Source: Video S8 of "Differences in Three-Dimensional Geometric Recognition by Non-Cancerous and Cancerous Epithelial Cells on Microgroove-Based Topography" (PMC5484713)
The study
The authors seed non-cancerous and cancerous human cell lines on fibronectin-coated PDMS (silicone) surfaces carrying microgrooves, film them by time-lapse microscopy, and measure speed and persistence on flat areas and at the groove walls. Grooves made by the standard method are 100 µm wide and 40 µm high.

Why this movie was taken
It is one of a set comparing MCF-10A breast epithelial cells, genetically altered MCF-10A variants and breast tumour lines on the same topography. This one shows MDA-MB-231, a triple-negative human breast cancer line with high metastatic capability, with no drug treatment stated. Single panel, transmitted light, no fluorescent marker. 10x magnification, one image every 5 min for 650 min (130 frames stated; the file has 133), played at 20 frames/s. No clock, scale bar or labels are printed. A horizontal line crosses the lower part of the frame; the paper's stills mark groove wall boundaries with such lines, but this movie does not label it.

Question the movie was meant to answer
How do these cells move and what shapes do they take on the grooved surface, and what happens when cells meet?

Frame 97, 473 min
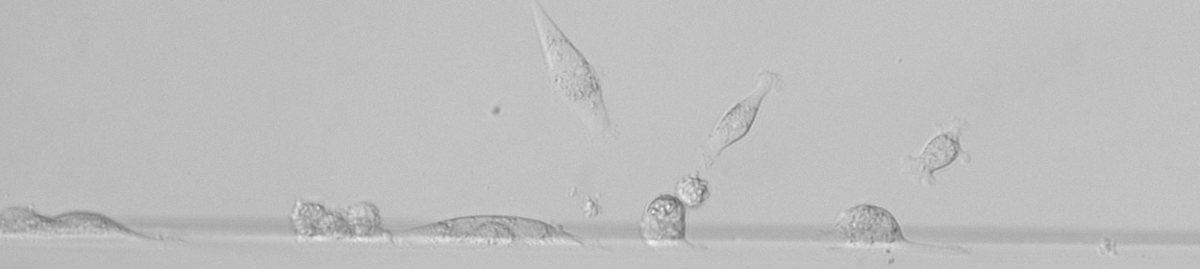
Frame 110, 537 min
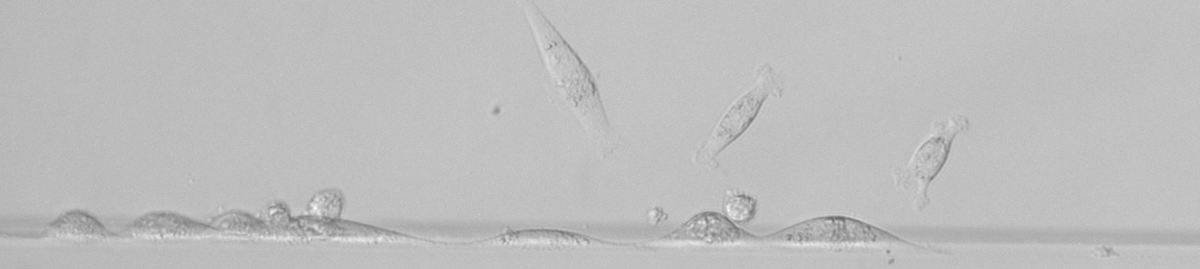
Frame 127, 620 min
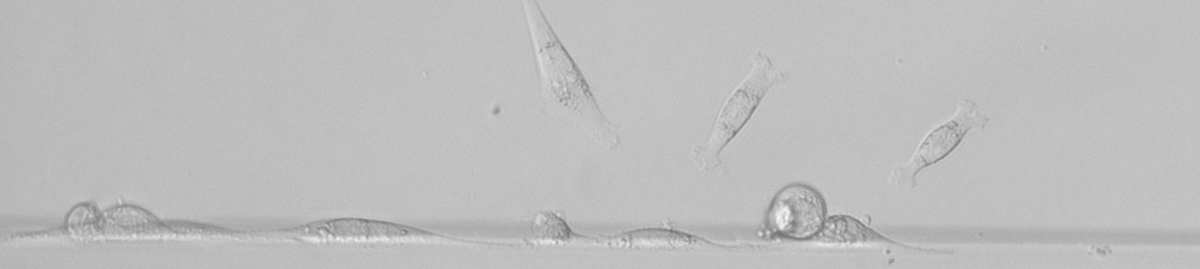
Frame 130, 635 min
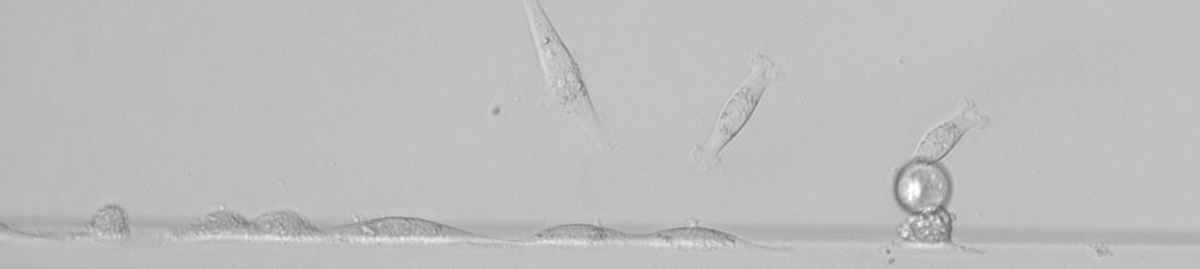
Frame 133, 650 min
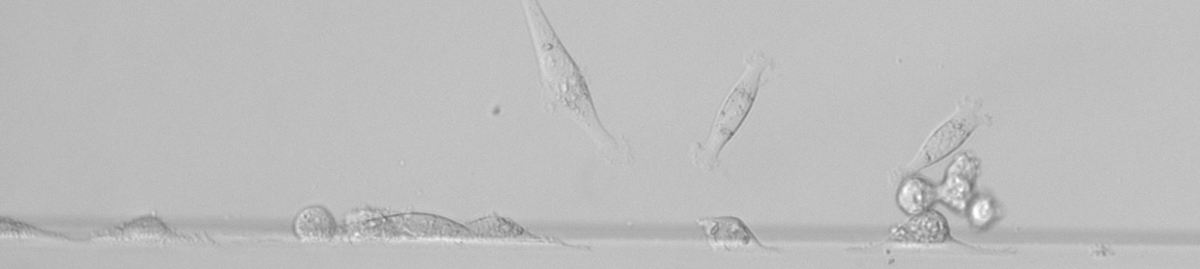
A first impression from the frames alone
A loose round cell may be taken up by a cell that is rounding, then freed when that cell constricts. Frames: the knobbly passenger is a separate body at 537 min. By 556 min it is no longer separate, and the tall body where it was contains a bright, round, off-centre mass. By 571 min that body is a large smooth sphere, which keeps its size to 635 min while the mass changes position. At 650 min the sphere has become a smooth lobe joined by a neck to a two-lobed knobbly mass, with a bright round body just outside. By eye from the sheets, the sphere's volume is closer to the lobes plus the outer body than to the lobes alone, which would fit the body having been inside; this is a rough estimate assuming spheres. Known: cell-in-cell structures and their link to mitosis are described in cancer lines. Inference: uptake during rounding, within about 20 min, and release at cytokinesis would be an unusual sequence. Overlap followed by multipolar division, or apoptotic fragmentation, remain possible.

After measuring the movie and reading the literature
Overlapping cells probably mistaken for swallowing
In one event in one film, a loose round cell seems to vanish into a rounding breast cancer cell and reappear about 100 minutes later as that cell pinches into lobes, but the same loose cell vanished and reappeared in the same way while merely overlapping another cell, so being swallowed is not shown and is not the likeliest account.

Whether the loose cell was inside the rounded cell cannot be tested here: there is one transmitted-light plane, no label and one event. What can be judged is whether the pictures require swallowing. They do not.

The shapes are real. At a groove wall, a loose round cell riding on a neighbour is separate up to frame 111. One frame later a rounded wall cell contains a bright mass in outline. The sphere stays 25.5-27 pixels in radius from frame 116 to 131, turns oval, and in the last frame is a smooth lobe necked to a two-lobed mass, with an out-of-focus body the passenger's size beside it.

The best evidence for simple overlap is that the same passenger did this before. At frame 48 it is a bright disc wholly within the carrier's outline; at frame 49 it is beside it, with a similar bright core and dark rim. In one of four other movies, a PC3 cell looks ring-enclosed in a neighbour and then slides out, defocused. During the event itself, bright material straddles the sphere's edge at frame 123, and at frame 132 a blurred margin lies on the side where the mass then is.

Three results go the other way. My score for texture outside the sphere, high in nine of twelve frames, was also high in three of four frames of a passenger-free dividing cell, so it proves little. In frame 119 and some others the mass is entirely inside. And the volumes lean towards the first reader: lobes alone recover about 0.7 of the sphere and lobes plus outer body about 0.85, while a clean division in Video S7 recovers 0.85-0.96. One pixel of radius changes the sphere by about 11%, and one lobe was sized by eye. The sphere also grew by more than one passenger relative to the same cell rounded at frame 85, so uptake alone does not balance either.

I infer a passenger stuck above or below a cell that rounded, probably for mitosis; mitosis and the number of poles are untested, and death in the final frame is possible. The paper cites this movie only for cells migrating past each other, and its figures viewed do not show the event. The nearest work found, reversible entrapment of MDA-MB-231 cells in RPE1, makes uptake conceivable. Overlap about 75%, uptake about 12%.

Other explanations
1. True uptake during rounding and release at constriction, about 12%. For: mass mostly inside the outline, dark crescent, volume ratio with the body 0.83-0.87 against 0.85-0.96 in a clean division. Against: loss within one 5-min interval, overlap precedent f48-49, edge straddled at f123, sphere gain larger than one passenger. Needs z-stacks and two-colour membranes; cannot be run here.
2. Bright mass is internal to the host and the passenger is hidden elsewhere, about 6%. Against: passenger-sized free body at f133.
3. Outer body is a daughter, not the passenger, about 7%. For: volume shortfall of the lobes. Against: radius match, no neck; the passenger is then unaccounted for.
Not exclusive of the above: partial embedding, the passenger pressed into the host's surface without closure (perhaps a quarter of the overlap account); death or blebbing at f133 rather than division (about 20%; last frame, no caspase marker; against: stable smooth sphere for over an hour, then oval, then one neck).

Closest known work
Nearest: PMC8885815 (opened, passages): MDA-MB-231 cells become entrapped in RPE1 cells and exit, usually resolving within hours. Same: line and reversibility. Differs: host is RPE1, shown with confocal labels, and release is not tied to host cytokinesis in the passages read.
PMC5505699 (opened, passages): mitosis drives entosis, but the dividing cell is the one taken in; here the supposed host rounds. Inner cells mostly die; hosts are prone to division failure.
PMC12121739 (opened, passages): MDA-MB-231 has extra centrosomes about 35% of the time; fits a multipolar division, no passenger.
PMC3409234 and PMC13325660 (not opened; abstract openings): neighbour engulfment in breast cancer cells; spontaneous multipolar mitosis.
PMC5484713 (source, opened): cells pass one another in S8.
Left as new, if uptake were true: release of a guest at the host's constriction. That is the part not shown.

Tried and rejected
The edge-texture score was my main test in the first draft; run on a passenger-free S7 sphere it also exceeds 8 in 3 of 4 frames, so it is demoted. My first by-eye estimate that a clean division loses about a fifth of its volume was too large: fitted, it loses 4-15%, which weakens my dismissal of the volume argument. Segmentation merged touching bodies. No splice or time jump found. Micrometre sizes not attempted: no scale bar.

